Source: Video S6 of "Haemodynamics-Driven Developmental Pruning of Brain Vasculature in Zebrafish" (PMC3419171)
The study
The authors image the midbrain blood vessels of living zebrafish larvae by confocal microscopy, following the same vessel segments over time, and test how blood flow relates to changes in the vessel network. In one experiment they inject fluorescent micro-beads (6.3 µm in diameter) into the circulation at the duct of Cuvier, so that beads lodge at random in brain vessels.

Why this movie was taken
It is a fast time-lapse of one small region containing a vessel segment with a bead, made to check the blood flow there. It is a single green-channel view. The line is not stated for this movie; in the paper's lines, green marks vessel endothelial cells (kdrl:eGFP) and, in some, also a subset of blood cells (PU.1:gal4-uas-GFP). The bead's colour and the larva's age are not given. Images were taken every 124 ms and play at 4 frames per second. The stated real duration of 31.8 s fits the playback time; 128 frames at 124 ms would be about 16 s. No clock or scale bar; contrast and brightness were adjusted.

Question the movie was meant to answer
What is the state of blood flow in a vessel segment that contains a bead?

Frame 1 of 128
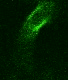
Endothelial cells here form the wall of a small midbrain vessel, probably marked by kdrl:eGFP. The confocal plane cuts the tube lengthwise, so the cells appear as two roughly parallel walls on either side of a dimmer lumen. One wall has a thicker, brighter stretch, perhaps where an endothelial cell body and nucleus bulge, since these cells are otherwise very thin. Both walls fade toward one end into a faint haze, most likely because the vessel curves out of the focal plane; this alone does not show that the vessel ends or narrows.

In a perfused brain capillary, pressure from the heartbeat drives plasma and blood cells through the lumen, and the endothelium senses the resulting shear. A 6.3 µm bead is close to the calibre of such vessels, so it can lodge and raise resistance. Blood would then tend to divert through parallel branches, leaving the plugged segment with slow, oscillating or no flow. A loose fit could still let plasma past.

At this moment the lumen is open between its walls and holds only weak, grainy signal, much of it probably detector noise. No bead or blood cell can be identified with confidence, and a single frame cannot reveal flow. The test is whether anything in the lumen moves along the vessel from frame to frame.

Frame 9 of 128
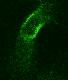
The vessel wall is most likely moving through the optical section, not remodelling. Over about a second, both endothelial walls come into focus progressively farther along the segment. Most of this shift falls in the second half of the interval, and by the end a curved band of wall closes off one end of the lumen. Endothelial cells could not build such a partition that fast. The plane probably now grazes the wall where the tube bends away in depth, and the faint continuation beyond it, now slightly brighter, supports the earlier idea of a bend. Larval movement or focal drift would explain this; a pressure pulse displacing the vessel is less likely but possible.

The lumen stays open and dim, and no blood cell or bead can be followed along it. This does not yet show stasis: unlabelled cells would be hard to see, and fast ones could cross the field between 124 ms frames. Wall displacement should not be read as flow.

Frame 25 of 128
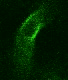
The endothelial tube holds its form, and nothing can be seen travelling through it. Over about two seconds (at 124 ms per frame), the band of wall that seemed to close one end of the lumen fades, partly returns and is weak again. An endothelial partition would not come and go so quickly, so this supports the view that the plane is grazing a bend. The broad, faint signal beyond the band is now somewhat stronger and about as wide as the tube, as expected if the same vessel continues just out of focus.

The two side walls stay about equally far apart, so there is no sign of constriction or collapse. The lumen between them stays dim, with only changing grain and no blood cell that can be followed. This fits slow or stopped flow, but unlabelled cells or clear plasma could pass unseen. A bead that does not fluoresce in this channel could also sit unseen in the dim lumen, though nothing outlines one.

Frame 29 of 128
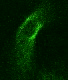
The vessel did not visibly change over this half second: both endothelial walls keep their spacing, and no cell or particle advances or swings back and forth in the lumen between them. The bright patches along the walls and the grain inside change from frame to frame without a consistent direction, so they are not evidence of blood moving.

The interval says little about flow. A larval zebrafish heart usually beats about two to four times per second (about 4 Hz in one study, PMC8771564), so these frames probably span at least one beat. With no labelled cell in the lumen, however, there is nothing that a pressure pulse could be seen to rock, so the absence of back-and-forth does not favour stalled flow. Plasma and unlabelled cells would be invisible whether they moved or not. The dim pocket between the walls stays in place, as either an empty stretch of lumen or a bead dark in this channel would; the frames cannot separate these.

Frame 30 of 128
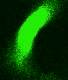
A strongly fluorescent body has entered the vessel lumen, the first clear evidence that something moves through this segment. Within one frame (about 124 ms), saturating signal fills the space between the endothelial walls and follows the vessel's curve. The faint patch nearby stays about the same, so neither a gain change nor endothelial growth explains it.

The body is probably a GFP-positive blood cell, squeezed into an elongated plug by a narrow capillary. A fluorescent bead passing through is also possible: a 6.3 µm sphere is rigid, but movement during the scan could smear its image along the tube.

The signal runs straight through the dim pocket and across the apparent closing band, so the lumen is open there and a dark bead stuck in that pocket is now unlikely. My earlier lean toward stalled flow is therefore weakened. One arrival gives neither direction nor speed, and cannot separate steady flow from a brief surge or a new blockage.

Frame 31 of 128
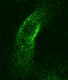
The vessel cleared the fluorescent body, so the lumen was passable and its contents were moving at that moment. The body fills the tube in one frame, and 124 ms later both endothelial walls and the dim lumen are back, with no bright remnant at either end. It therefore entered and left the focused stretch within about a quarter of a second. If the vessel is roughly capillary-sized and the body crossed the whole stretch, that probably means at least about 100 µm/s, more like a driven transit than slow drift. It could instead have been pushed in and drawn back out of the same end.

This makes a new blockage in this stretch unlikely and argues against complete stasis. Nothing partway out is caught, so direction remains unknown, and an exit in depth at the bend is possible.

A labelled blood cell or a mobile bead would both fit. Its elongated outline may partly be motion during the scan, so squeezing is not established. The walls keep about the same spacing, with no lasting distension. One passage cannot distinguish sustained flow from an occasional surge past a bead elsewhere; repeated transits would.

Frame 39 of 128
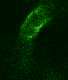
The vessel as a whole has probably shifted through the focal plane again, and no second fluorescent body is caught in its lumen. For roughly the first 0.6 s after the transit, the endothelial walls stay nearly still. Over the next few frames both walls sharpen farther along the tube, the opposite continuation fades, and a curved band of wall again closes that end. Because the labelled body ran straight across this place, the band is best read as wall grazed at the bend, not a partition.

The timing also argues against arterial pulsation: a typical larval heart would beat at least once during the quiet stretch, yet the displacement comes late. Larval movement or drift fits better.

The walls keep about the same spacing, so the lumen has not collapsed. About a second without a visible passage does not show that flow stopped, since labelled cells may be sparse, a transit can last a single frame, and plasma is invisible. Sustained flow remains unproven.

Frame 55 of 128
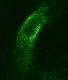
The vessel is probably being carried back and forth through the focal plane, with its wall intact. Over about two seconds, the apparent closed end of the lumen first slides along the tube, away from the faint continuation, which almost vanishes. It then returns, and by the end opens into a broader, brighter continuation. Endothelial cells could not build, move and remove a partition this quickly, so the grazed-bend reading gains support. Because the shift reverses, one-way focal drift, which I allowed earlier, now looks less likely. The swing takes longer than a typical heartbeat, so pulsation is a poor fit.

Midway, about 2.1 s after the bright body, diffuse signal fills one side of the tube's far end for a single 124 ms frame. When the vessel passed through the same position near the start of the movie, this place stayed dim, so obliquely cut wall is an unlikely explanation. A labelled blood cell passing just out of focus is more likely. The signal is far weaker than the earlier body, so I count it as a probable faint passage, not a clear one. It shows no direction, and sustained flow remains unproven.

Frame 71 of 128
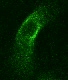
The vessel stays open and structurally steady over these two seconds, and no second bright body is caught in its lumen. Both endothelial walls keep the same spacing and nearly the same position. The band at the bend sharpens most late in the interval, then softens again, while the hazy continuation beyond it persists. This is far smaller than the earlier swings and fits slight tissue movement through the plane, not wall remodelling.

About five seconds have now passed since the single clear transit, and about three since the fainter patch of signal that was probably an out-of-focus cell. Labelled bodies therefore seem infrequent here, although a one-frame passage could be missed. That could mean low or intermittent flow, perhaps because a bead elsewhere raises resistance, or ordinary flow of plasma and unlabelled cells with few labelled ones among them. The open lumen does not decide between these: in general, vessels that lose flow narrow or regress over much longer times than seconds.

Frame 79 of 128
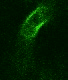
The vessel is probably being carried through the focal plane once more, with no visible change in its structure or flow. For about the first 0.6 s both endothelial walls stay almost still. Then, within roughly 0.4 s, their focused stretch slides along the tube, a rounded end forms at the bend, and the continuation beyond it nearly disappears. This repeats the shift soon after the bright transit almost exactly, about five seconds later and into nearly the same position. A recurrence that close fits a repeating slow movement of the tissue or of the setup better than an isolated twitch. It is too slow for the heartbeat and too fast and reversible for wall remodelling.

The half of the lumen next to the bend now looks hazier, while the other half stays dark. The same haze was present at the matching point of the earlier shift, so it is most likely the plane skimming the curved wall, not a cell.

No body as bright as the earlier one is caught. That transit remains the only clear evidence of flow, with one fainter probable passage since, so whether flow is sustained or intermittent stays open.

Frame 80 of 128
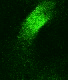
The vessel has most likely received a second bright fluorescent body. In one 124 ms step, the dark part of the lumen brightens to well above the endothelial walls beside it, and a compact oval of signal spans the tube. It is strongest beside the thick wall stretch, perhaps an endothelial cell body, and fades toward both ends. It does not saturate as the first body did, so this one is probably dimmer or lies slightly out of the focal plane.

Tissue movement is a weaker explanation. The tube was already shifting, and a slip of the plane from mid-lumen to wall would spread signal across it. Thin endothelium cut face-on, however, should not outshine the same wall cut edge-on, and a slip would not be expected to make a local oval.

A labelled blood cell is the likelier body, though a mobile fluorescent bead also fits. Its outline is much shorter along the tube than the first fill, so it does not occupy the whole focused stretch. If it persists as the vessel shifts back, a lodged body becomes likelier; prompt clearance would mean moving contents. One frame gives neither direction nor speed.

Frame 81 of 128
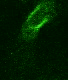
The vessel cleared the second fluorescent body within one frame (124 ms), so the body was mobile. The signal that filled the tube is gone, and both endothelial walls and the dim space between them are back along nearly the same outline, with no bright remnant at either end. This further weakens tissue movement as the cause of the fill: the plane would have had to slip onto the wall and return almost exactly within about a quarter of a second, whereas earlier shifts took longer and displaced the focused stretch. A quick twitch is unlikely but not excluded.

A labelled blood cell is the likelier passenger; a mobile bead also fits. Nothing remains lodged in focus. The two bright fills, about six seconds apart, suggest that this stretch is at least intermittently perfused. Neither reveals direction, and unlabelled blood between them would go unseen, so steady and intermittent flow remain unresolved.

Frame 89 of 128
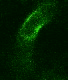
The vessel remained open for about a second after the second fill, and nothing appears to have lodged in the focused stretch. For roughly the first half second both endothelial walls hold nearly the same outline around a dim lumen. Then, within about 0.4 s, the focused stretch slides back along the tube, partly reversing the shift before the fill. The rounded end re-forms farther along, and the faint continuation beyond it brightens. The thick wall stretch looks shorter, most likely because the plane now cuts another level of the same endothelial bulge. This return repeats the one seen about five seconds earlier, which fits a recurring tissue or focus movement; endothelium could not remodel this fast.

This shift was about as large as the earlier one, yet the lumen did not fill with signal. That makes tissue movement a weaker explanation for the second fill and favours a fluorescent body passing through, probably a labelled blood cell. No further passage is caught, though a one-frame transit could be missed, so steady and intermittent flow remain unresolved.

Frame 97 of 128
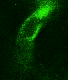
The vessel has probably received a third fluorescent body, caught this time while it occupies only part of the tube. Over the first 0.9 s the lumen stays dim, and the focused stretch shortens gradually at the end opposite the curved closing band, fitting a slow tilt or shift through the plane. Then, within one 124 ms frame, saturating signal spans the lumen at that end, while both endothelial walls and the dark lumen beside it barely change. A tissue twitch could hardly brighten one part so strongly and leave the rest in place, so this also strengthens the moving-body reading of the earlier fills.

A labelled blood cell is likeliest; a bead remains possible. It could be entering there, or leaving after crossing unseen between frames, so direction is unknown. The appearances, about 6 s and then 2 s apart, look irregular. They could be separate cells carried by flow, or one body oscillating in and out. Whether this one clears or stays will test for lodging.

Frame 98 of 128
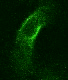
The vessel cleared the third fluorescent body within one frame (124 ms), so the body did not lodge in the focused stretch. Where it spanned the lumen, only faint, grainy signal remains, and both endothelial walls reappear at about the same spacing. This answers the lodging test from the last note: the body was mobile, more likely a labelled blood cell than the trapped bead.

Its route is still hidden. The body may have run through the tube and past the bend between frames, or left by the end where it appeared. The second route would fit a cell pushed in and drawn back in a poorly draining segment, so three brief appearances show moving contents but not net through-flow.

The lumen's curved closing band also loosens, and the wall beside it can be followed slightly farther past the bend. A small tissue shift explains this better than endothelial remodelling, and the slightly stronger haze there does not identify a departing cell.

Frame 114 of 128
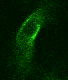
The vessel probably received another labelled body, fainter than the first three, about 1.2 s after the third. Midway through these two seconds, the dark lumen fills with diffuse signal along most of the focused stretch within one 124 ms frame, stays partly filled in the next, and is dim again in the one after. Both endothelial walls hold their place throughout, so a plane grazing the wall explains this poorly. A blood cell passing just above or below the plane would look this weak and spread out, and so would a dimly labelled one.

This is the first signal to last into a second frame. It may have moved more slowly than the bright bodies, which were each gone by the next frame. Its centre shifts too little to give a direction. It could also be the third body pushed back into the stretch out of focus, so irregular push and pull is not excluded.

The walls keep the same spacing, with no sign of constriction. The faint passage adds to the evidence against complete stasis, but it does not separate sparse labelled cells in continuous flow from intermittent perfusion, because plasma and unlabelled cells remain unseen.

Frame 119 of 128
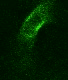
The vessel has probably slid through the focal plane again, with its wall intact and no fourth bright body caught in its lumen. For about 0.3 s both endothelial walls stay nearly still. Then, within roughly a quarter of a second, their focused stretch moves along the tube, a rounded end forms at the bend, and the continuation beyond it almost vanishes. The walls keep about the same spacing, so the vessel is not constricting. This is the third such shift, each about five seconds after the last and into nearly the same position. That regularity makes separate larval twitches an unlikely cause. A slow body rhythm or a regular movement of the setup would fit; these frames cannot say which.

The lumen now looks grainier and hazier, just as it did at the same point of both earlier shifts. Grazed wall explains this best, since the haze comes with the position and stays far dimmer than the bright bodies. Specks lasting a single frame are most likely noise, not cells.

About 2.7 s have passed since the third bright body, and about 1.5 s since the fainter fill, still too short to distinguish sparse labelled cells in steady flow from intermittent perfusion.

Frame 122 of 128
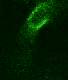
The vessel is still being carried through the focal plane, and no fourth bright body is caught in its lumen. Over about 0.4 s, the dark lumen shortens from the bend end, away from the faint continuation. The stretch it leaves turns to haze, its old rounded end fades, and a new closing band forms beside the thick wall. Endothelial cells could not shift a partition that quickly, so the plane is most likely cutting the sloping wall at a new level. The thick stretch now looks longer and thinner, as expected if the same endothelial bulge is cut differently.

The haze stays far dimmer than the three earlier bodies and does not travel as a unit, so it gives no sign of a passing cell, though one out of focus cannot be excluded. The lumen that remains in focus has not narrowed clearly. About 3 s after the third body, these frames add no evidence for or against sustained flow.

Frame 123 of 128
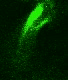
The vessel has most likely received a fourth bright fluorescent body, which lies along one side of the lumen rather than plugging it. Within one 124 ms frame, saturating signal covers the thinner endothelial wall and the lumen next to it, while the thick wall opposite stays nearly in place with a dim gap between. That gap weakens my frame 30 idea of a cell squeezed to fill the tube, since this body leaves room for plasma to pass.

Its long, tapering shape suits a deformable labelled blood cell, or one smeared by motion during the scan, better than a stationary 6.3 µm bead. A fainter tail runs from it past the bend. Because the thick wall has hardly moved, this tail probably belongs to the body and its smear or glow, not to wall coming into focus. A bulging endothelial cell newly in focus is a weaker explanation for so bright a body.

The bright appearances, about 6, 2 and 3 s apart, fit sparse cells arriving irregularly, with fainter fills between them. Direction and net through-flow remain unknown, and prompt clearance would again argue against lodging.

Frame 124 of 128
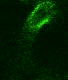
The vessel cleared the fourth bright body within one frame (124 ms), so it did not lodge in the focused stretch. The thinner endothelial wall reappears as a narrow line where the body lay, facing a dim, open lumen. A bulging endothelial cell could hardly vanish so fast while the thick wall stays in place, so a passing labelled blood cell is now clearly the better reading.

The faint extension past the bend disappeared along with the body, as expected if it was the cell's tail or motion smear. The rounded far end is also sharper, which suggests a slight further shift of the plane.

All four bright bodies were gone by the next frame, which supports repeated movement of blood contents here rather than complete stasis. If a bead sits in this segment, it may not fully seal it. Irregular push and pull is still possible, since no body has revealed its direction, and net through-flow remains unproven.

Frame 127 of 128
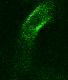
The vessel is beginning to swing back through the focal plane, and no fifth bright body is caught in its lumen. Over about 0.4 s, both endothelial walls come into focus nearer the bend, and the tube can be followed slightly farther into its faint continuation. The rounded end at the opposite side fades over the same frames. This reverses only part of the slide seen before the fourth body. It matches the returns that followed the earlier shifts, so it again fits a recurring tissue or focus movement rather than remodelling by endothelial cells.

The lumen first turns hazy, then a dim pocket reappears closer to the bend. This haze is diffuse and far weaker than the four bright bodies, so grazed wall explains it better than a passing cell. The walls stay apart, with no sign of collapse.

Near the movie's end, the four brief bright appearances and two fainter probable passages argue against complete stasis in this stretch. No bead has been identified, however, and no body has revealed a direction, so a leaky blockage, irregular push and pull, and sustained flow with sparse labelled cells all remain possible.

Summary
Brain endothelial cells form a tube through which heartbeat-driven pressure moves plasma and blood cells. A lodged bead adds resistance and can divert blood into parallel branches. Here, both walls, probably kdrl:eGFP-labelled, enclosed a lumen that stayed open and usually dim. At 124 ms per frame, strongly fluorescent bodies appeared at about 3.6 s (frame 30), 9.8 s (frame 80), 11.9 s (frame 97) and 15.1 s (frame 123). Each was gone one frame later. The first filled most of the visible tube, the second a shorter oval across it, the third one end and the fourth mainly one side. Two fainter fills, at about 5.7 s (frame 47) and 13.1 s (frames 107–108), were probably labelled cells passing out of focus. In the study's companion movie of vessels with no bead mentioned, the authors mark a similarly bright body as a blood cell, which supports that identity here. No body was followed from entry to exit. About every 5 s the vessel shifted abruptly through the optical section and then eased back, making its apparent end open and close without remodelling. Wall spacing at rest did not change, and nothing visibly lodged.

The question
The movie answers partly. The visible stretch was probably not completely static: bright bodies came and went in frames 30–31, 80–81, 97–98 and 123–124, with fainter passages at 47 and 107–108. Labelled cells were nevertheless rare: 4 of 127 frames held a bright body, against 45 of 126 in the companion movie at 110 ms per frame. That fits much reduced or intermittent flow, but the two fields differ in size, vessels and possibly labelling. A commentary on the study describes bead-injected segments as blocked and later pruned (PMC3424260); occasional passages here suggest that any blockage was incomplete or that cells were pushed in and out beside it. No bead was identified, so I cannot tie the movement to its position or say how well it seals. No body showed its direction. Ordinary flow with sparse labelled cells is not excluded, nor is a moving fluorescent bead. Quiet intervals do not show arrest, because plasma and unlabelled cells are invisible.

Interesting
1. The bright bodies arrive irregularly, about 6, 2 and 3 s apart, and not at a fixed point of the vessel's 5 s movement. This could mean few labelled cells in continuous flow, or intermittent perfusion with branches competing for blood. Confidence is low with so few events. Labelling all red cells (gata1:dsRed) with a plasma dye and fast line scans, in plugged and neighbouring segments, would separate these and give direction.

2. The vessel's displacement is strikingly regular: abrupt shifts begin at frames 37, 77 and 117, and the images at matching points are nearly the same. The companion movie also loses focus twice, about 5 s apart. Random twitching is therefore unlikely and the heartbeat is too fast; a slow body rhythm or a periodic movement of the imaging setup would fit. I am confident of the rhythm, not its cause. Imaging a fixed fluorescent sample on the same setup, and heartbeat recording in a paralysed larva, would test this.

3. One wall keeps a thick, bright stretch beside the lumen. It may be an endothelial nucleus and cell body, which could locally narrow the passage and add resistance. Confidence is moderate for a cell body, low for any flow effect. A nuclear endothelial marker with three-dimensional lumen measurements and cell-speed tracking would test it.

